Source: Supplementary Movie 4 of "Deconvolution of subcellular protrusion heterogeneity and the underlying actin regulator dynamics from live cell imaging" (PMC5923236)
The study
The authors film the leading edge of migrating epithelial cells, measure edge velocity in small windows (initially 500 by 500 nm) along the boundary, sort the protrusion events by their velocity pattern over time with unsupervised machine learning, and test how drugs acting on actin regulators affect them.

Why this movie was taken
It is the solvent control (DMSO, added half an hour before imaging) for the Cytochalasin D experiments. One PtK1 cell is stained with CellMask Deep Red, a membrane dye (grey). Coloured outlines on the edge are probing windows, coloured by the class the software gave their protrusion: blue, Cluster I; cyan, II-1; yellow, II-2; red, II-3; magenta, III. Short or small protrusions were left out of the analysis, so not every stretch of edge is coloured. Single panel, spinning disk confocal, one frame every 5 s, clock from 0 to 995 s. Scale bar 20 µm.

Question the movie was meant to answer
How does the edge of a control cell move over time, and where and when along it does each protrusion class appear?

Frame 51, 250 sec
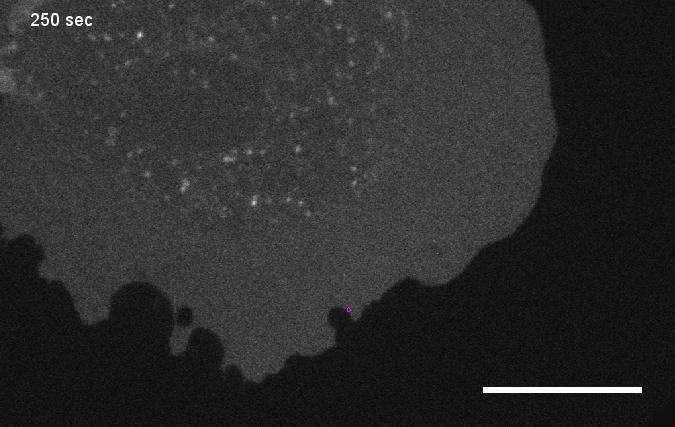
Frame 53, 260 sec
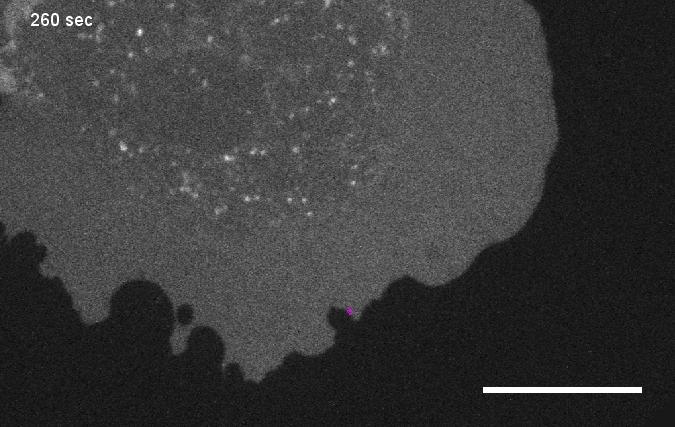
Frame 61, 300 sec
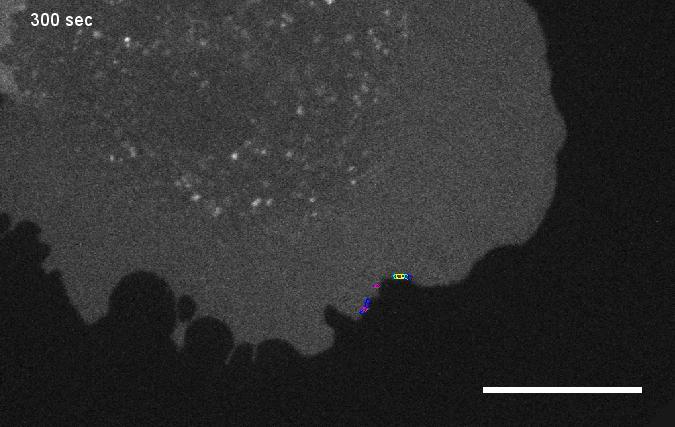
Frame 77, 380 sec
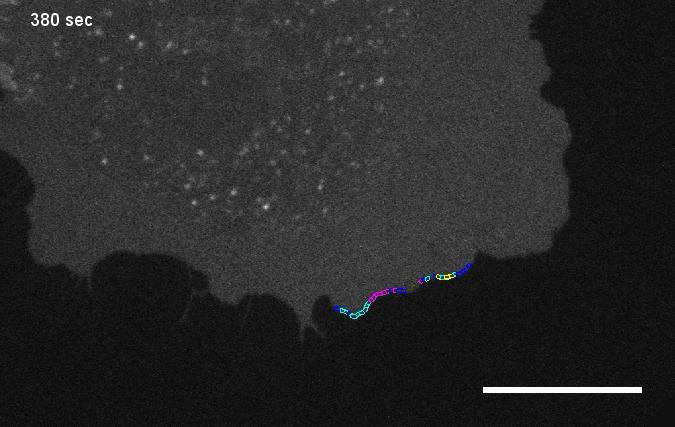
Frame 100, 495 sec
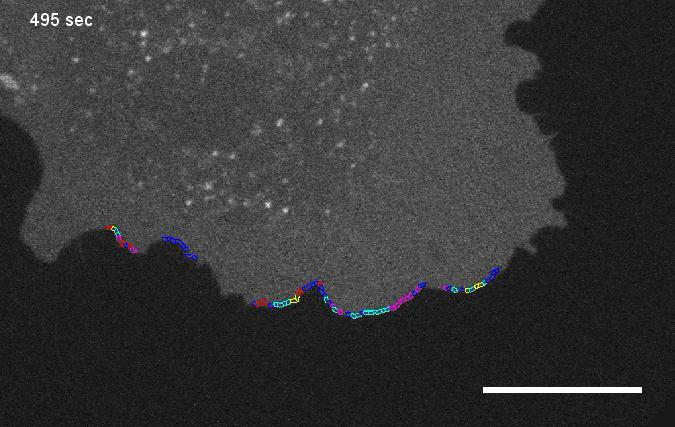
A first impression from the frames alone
The 'swap' of active edges may be a slow protrusion–retraction wave travelling round the cell edge. Seen: protrusion fails in spatial order. The far shoulder slows at about 190 s, the apex stalls around 380–450 s, the corner near the base withdraws by 495 s, the Cluster III front stalls at about 750 s and the Cluster I front at about 875–890 s. Clear advance starts in a similar order: the stretch by the lobe's base from about 340 s, the blunt-tip remnant and next notch at about 425–540 s, the Cluster I concavity at about 500–580 s and the far bay from about 540 s. The far shoulder, which failed first, also restarts first (about 720–760 s), followed by the sheet below it (by 855 s) and the next step (950–985 s). By eye, the stall front covers roughly 80 µm in roughly 700 s. Known: lateral actin-driven edge waves occur in other cells. Inference: the earlier reading, two sides competing for tension or regulators, predicts antiphase, whereas a wave predicts ordered delays and also lets shoulder and flank advance together late on. Weakness: one cell, few cycles, and the apex outlasts both its neighbours.

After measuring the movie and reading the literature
Protrusion stops in turn around one cell's edge
In the one control cell filmed, outward movement stopped roughly in order along about 80 micrometres of edge over about 11 minutes, lobe by lobe, but none of five other cells, mostly drug-treated, showed the full pattern.

Counts first: this is one DMSO cell, about one cycle and about three lobes. None of the five other movies shows the full pattern, and no second DMSO cell could be opened.

The reader proposed that active edges change over as a slow travelling wave, not a swap between two sides. I re-segmented every frame and mapped edge velocity on substrate-fixed coordinates without the tracked windows.

The stopping order is real in this cell. The main advance ends at about 280 s on the upper right flank and about 945 s some 80 um clockwise: rho 0.94 over 83 of 101 bins, surrogate p 0.001, about 7 um/min, stable in six other coordinate versions. Starts follow more loosely (rho 0.75, p 0.04). The flank that failed first restarts from about 740 s, roughly in order. Lag grows with distance, and interior drift is negligible.

Several measurements go against a wave. The summed lag asymmetry is not significant (p 0.14). Retraction runs are ordered the opposite way, rho -0.38 for starts and -0.60 for ends. A few stops are out of order. Within lobes, stops are strongly graded in one of three, and starts show no order in the two where they are visible. A line and three steps describe the stops equally well, and starts fit non-monotone blocks better than a line. The conspicuous retraction diagonal after 650 s is largely a bay flank sweeping sideways.

A simple two-sided swap also fits poorly: two steps are worse than a line and the first lobe's stops are graded. The active zone moves sideways at 5.0 um/min against a mean peak advance of 2.2 um/min, and asymmetry survives removal of whole-cell translation. The best description is a stepped relay of lobes, at 0.45; chance ordering of a few independent lobes remains possible at 0.25. Coupling between lobes, and any actin, Rac or tension mechanism, is untested, since only a membrane dye was filmed.

The source paper does not report this in the text passages, figures and supplementary pages examined; Fig 6 pools onset-registered events, discarding position. The nearest paper opened, PMC3914813, already reviews lateral edge waves and ten-minute lamellipodium cycles. What is left as new is one slow, single-direction example. Velocity maps of the 22 DMSO cells behind Fig 6 would settle whether it is more than that.

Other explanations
(1) Chance order of about three independent lobes. For: any monotone order has probability 1/3, lag asymmetry p 0.14, retraction order reversed, 0 of 5 repeats. Against: surrogate p 0.001 for stops (surrogates assume stationarity, so this is not decisive) and a graded first lobe. Likelihood 0.25.
(2) Two-sided antiphase swap. For: zero-lag r -0.31 at 40 um; retraction on the lower left precedes that on the right. Against: two-step stop fit worse (BIC 190 vs 173), graded first lobe. Likelihood 0.15 as the whole account; it could still drive a relay.
(3) Whole-cell turning. For: translation plus uniform growth explains 51% of variance, and its direction rotates clockwise. Against: residual index 0.44, p 0.008; interior nearly static. Mostly another description of the shifting active zone.
(4) Flank geometry. For: explains the 650-980 s retraction band. Against: the 280-405 s stops lie on a smooth convex edge; protrusion-only index 0.53. A partial contribution.

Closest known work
Nearest opened: PMC3914813 (passages; a model paper) reviews lateral waves around the circumference of spreading cells (Doebereiner 2006), V-state bulges travelling laterally (Machacek & Danuser 2006) and whole-lamellipodium cycles of about 10 min. Same: lateral travel, slow cycling. Left as new: only a measured single-direction stop order in one PtK1 cell over 80 um and 11 min.
PMC3305346 (passages): Dictyostelium protrusive motion travels along the boundary; curvature peaks 11-36 um/min. Same kind, faster, different cell.
PMC6091976 (passages): edge-velocity spectra; cites transverse waves; no matching result in passages read.
PMC7380942 (passages): Rho/Rac waves from front to rear through the cell, not along the edge.
PMC8942371 (search abstract only): Rac1/RhoA and finite protrusion lifetime.
Not read: Machacek & Danuser 2006 (PMC1367294 per; a wrong id was tried) and the Allard & Mogilner review (not open). Either may already contain this case.

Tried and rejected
Drift and choice of coordinates (seven versions) rejected as causes. Simple two-sided swap: worse two-step fit. Pure translation: residual asymmetry. Late retraction diagonal as wave evidence: largely geometry. Uniform wave of starts: within-lobe order about zero. Repetition elsewhere: not supported. A fixed protrusion lifetime, claimed in my first draft: withdrawn, because the median of 350 s (IQR 330-390) comes from 52 of 101 bins in about two lobes, with the first lobe's starts censored.

